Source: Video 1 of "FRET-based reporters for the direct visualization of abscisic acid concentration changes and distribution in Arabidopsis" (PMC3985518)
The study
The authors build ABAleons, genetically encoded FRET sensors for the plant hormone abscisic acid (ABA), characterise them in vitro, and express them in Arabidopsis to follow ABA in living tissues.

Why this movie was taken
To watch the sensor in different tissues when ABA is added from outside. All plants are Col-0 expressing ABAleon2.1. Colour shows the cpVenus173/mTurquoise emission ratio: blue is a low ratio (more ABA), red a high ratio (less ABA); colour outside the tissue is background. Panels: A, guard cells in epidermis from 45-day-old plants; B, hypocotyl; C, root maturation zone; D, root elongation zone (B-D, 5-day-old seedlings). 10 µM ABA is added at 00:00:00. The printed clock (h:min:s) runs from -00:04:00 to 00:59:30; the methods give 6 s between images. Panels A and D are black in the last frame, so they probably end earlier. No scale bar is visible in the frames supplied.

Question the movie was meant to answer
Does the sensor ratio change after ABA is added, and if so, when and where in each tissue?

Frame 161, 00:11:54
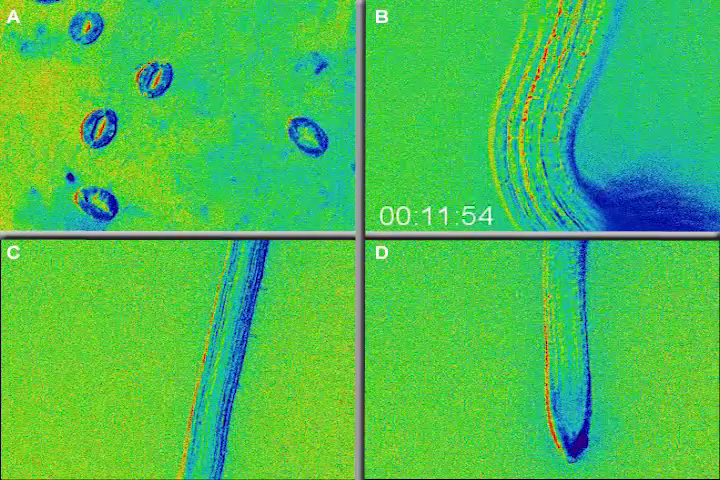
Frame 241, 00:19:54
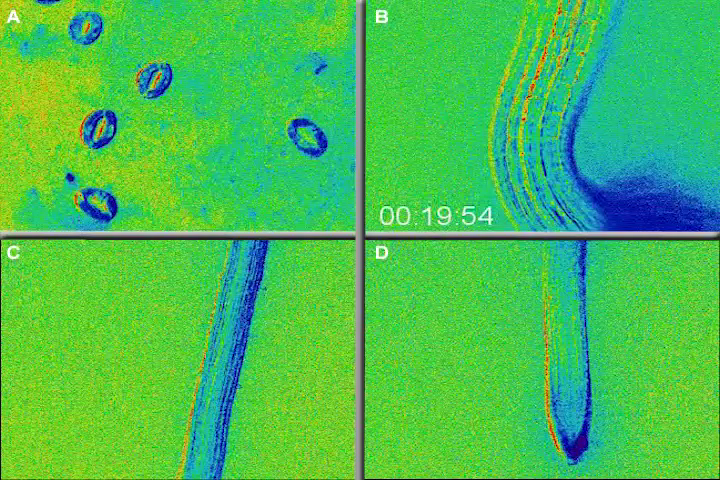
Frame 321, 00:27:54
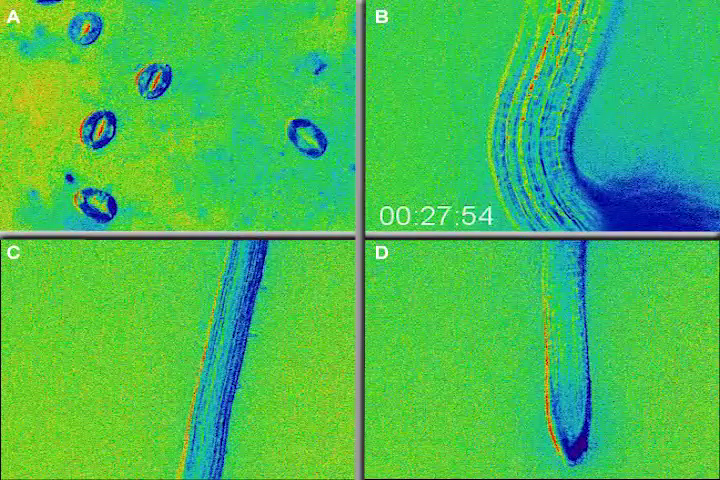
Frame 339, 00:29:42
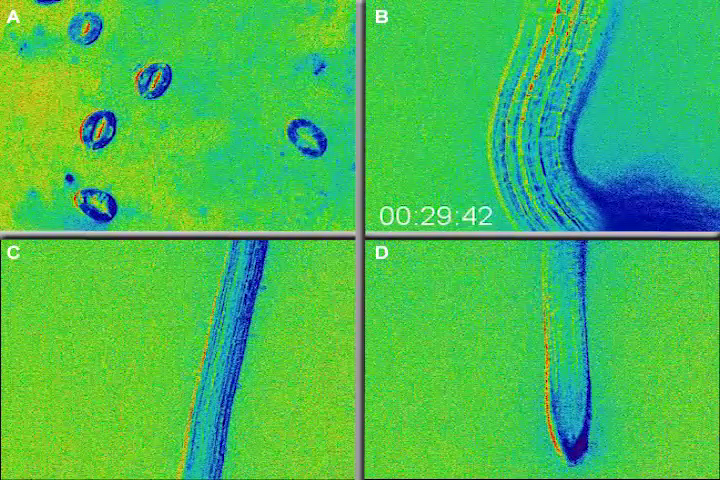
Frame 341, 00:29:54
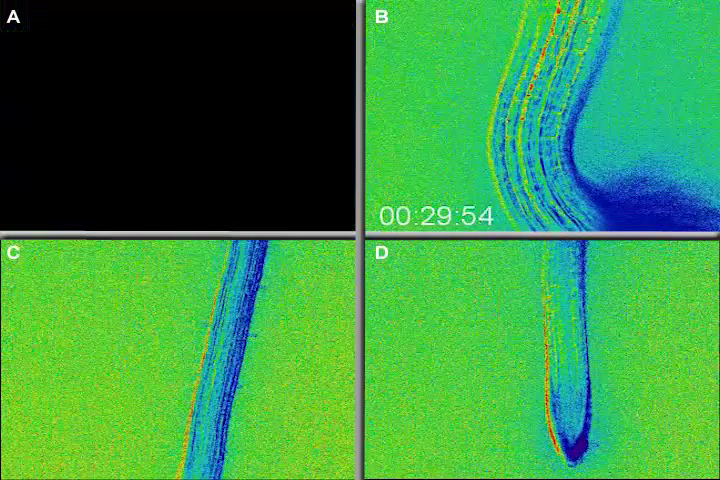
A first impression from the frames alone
ABA response advances along the hypocotyl as a front starting next to the blurred low-ratio band. Seen: the ratio falls first past the bend, then around it, then in the straight part. Half-falls are at roughly 13, 18-21 and 35 min, and outer and inner files at one level fall nearly together. Inference: slow, uniform crossing of the cuticle would give a simultaneous or outside-in fall, so ABA probably arrives lengthwise. It could travel through vascular tissue or walls, from cell to cell after entry at a permeable root or collet, or in a thin film of bath creeping along the organ. Bleaching and a general pH drift do not naturally produce this order. The background describes ABA addition but predicts no travelling response.

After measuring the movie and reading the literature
ABA response climbs the seedling stem as wave
After the hormone ABA is added to the bath, the sensor in this one seedling's stem responds first near the base and then progressively higher up, at roughly 22 micrometres per minute; the authors report and plot this wave themselves.

What cannot be tested here comes first: there is no dye, no local application at the stem base, no transporter mutant and no second movie, so the cause and route of the wave are not established.

The wave itself is real in the one hypocotyl filmed. Half-fall of the ratio colour comes at about 12.5 min near the base and about 37 min some 530 um higher, at 22-25 um/min on an approximate scale. Across 26 levels the order is almost perfect, with 22 of 25 adjacent steps in the same direction. Background drift and a small sideways movement do not account for it. Neither root panel shows a comparable front: levels differ by only about 1.5 min, though slight gradients exist.

It is not new. The authors describe a directional, wave-like response, give 16.4 um/min from three experiments, and state in this video's legend that it runs from the hypocotyl base towards the shoot. They plot this seedling and a second with the same order. Solvent controls stay flat and the empty sensor does not fall.

The first reader's interpretation is partly supported. Bleaching and pH drift are unlikely. Lengthwise arrival is plausible because the delay along the organ, about 25 min, far exceeds the delay across it. But the response across the organ is not simultaneous: the middle is later than the right flank at 24 of 26 levels, by a median of 2.4 min, and later than the left at 18 of 26. That gives no sign of the vasculature leading and leaves room for entry through the surface or from the bath.

My preferred explanation, at about even odds, is entry near the permeable base followed by spread along the tissue. ABA given only to the root maturation zone did not reach the hypocotyl in three hours, although the authors note that transpiration was probably low. Several results do not favour it. Simple diffusion from the moment of addition fits worse than constant speed, and the front does not broaden. In a whole seedling after two hours strong change is confined to the lower hypocotyl. The upper hypocotyl responds even with its base on dry clay. Graded permeability, uneven bath contact (no mixing is stated) and active transport all remain open.

One detail merits a check: between the authors' boxes, this seedling and the supplement example look faster, about 27-28 um/min, than the published mean. My scale and box positions are approximate, so no error is claimed.

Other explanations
1. Graded surface permeability, local entry everywhere but later with height. FOR: flanks lead the middle (24/26 and 18/26 levels); upper hypocotyl takes up ABA with its base on clay; limited whole-seedling response. AGAINST: simple slower entry should make falls more gradual higher up; none seen. About 23%.
2. Bath delivery: 10 uL into 90 uL over agarose, no mixing stated; mixing or a creeping film could set the order and would also give flank-first timing. AGAINST: base-first in the second seedling and in the authors' three experiments; roots show no front, but in separate dishes. Cannot be tested without dye. About 13%.
3. Active or polar transport from base to shoot, the strong form of the authors' 'wave-like' transport. FOR: near-constant speed, no broadening. AGAINST: the middle third is late, so no sign of the vasculature leading (depth is mixed in these images, so not decisive); no response to root-applied ABA, which the authors attribute possibly to low transpiration. No mutant or inhibitor tested in the hypocotyl. About 13%.
4. Bleaching, pH, drift or display. AGAINST: controls; small background change; opposite mTurquoise and cpVenus173 changes in Fig 3D; related sensor ABAleon1.1 is stable at physiological pH, though it changes strongly below pH 6.2. About 1%.

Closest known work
Nearest: PMC3985518 (opened; the source): same movie, front, direction, interpretation and a rate. Left as new: only finer description (26 levels, flank-first lag, no broadening) and untested mechanistic alternatives.
PMC3985516 (opened by keyword; Insight): mentions ABA transport into tissues; no hypocotyl front in the passage found.
PMC3985517 (opened by keyword; ABACUS1): hypocotyl only in localisation passages; no front found.
PMC10356609 (opened by keyword; ABACUS2): reproduces shoot-to-root transport; a different basal pattern at the root-hypocotyl junction; no upward front in passages returned.
PMC7923382 (abstract only): permeability contributes to gibberellin gradients along roots; different hormone and organ.
PMC5326792 (abstract only): lipid transfer protein and etiolated hypocotyl permeability; background to rival 1.

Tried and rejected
Bleaching, pH or display drift. Sample drift as cause, ~4 px, corrected. Comparable front in panels C and D: none, only ~1.5 min gradients. Vascular-first arrival: middle is late, not early. Diffusion-like arrival law from time zero: worse than linear. My first claim that falls steepen with height: withdrawn, no trend after drift correction. Later account of the same front: none in six searches.

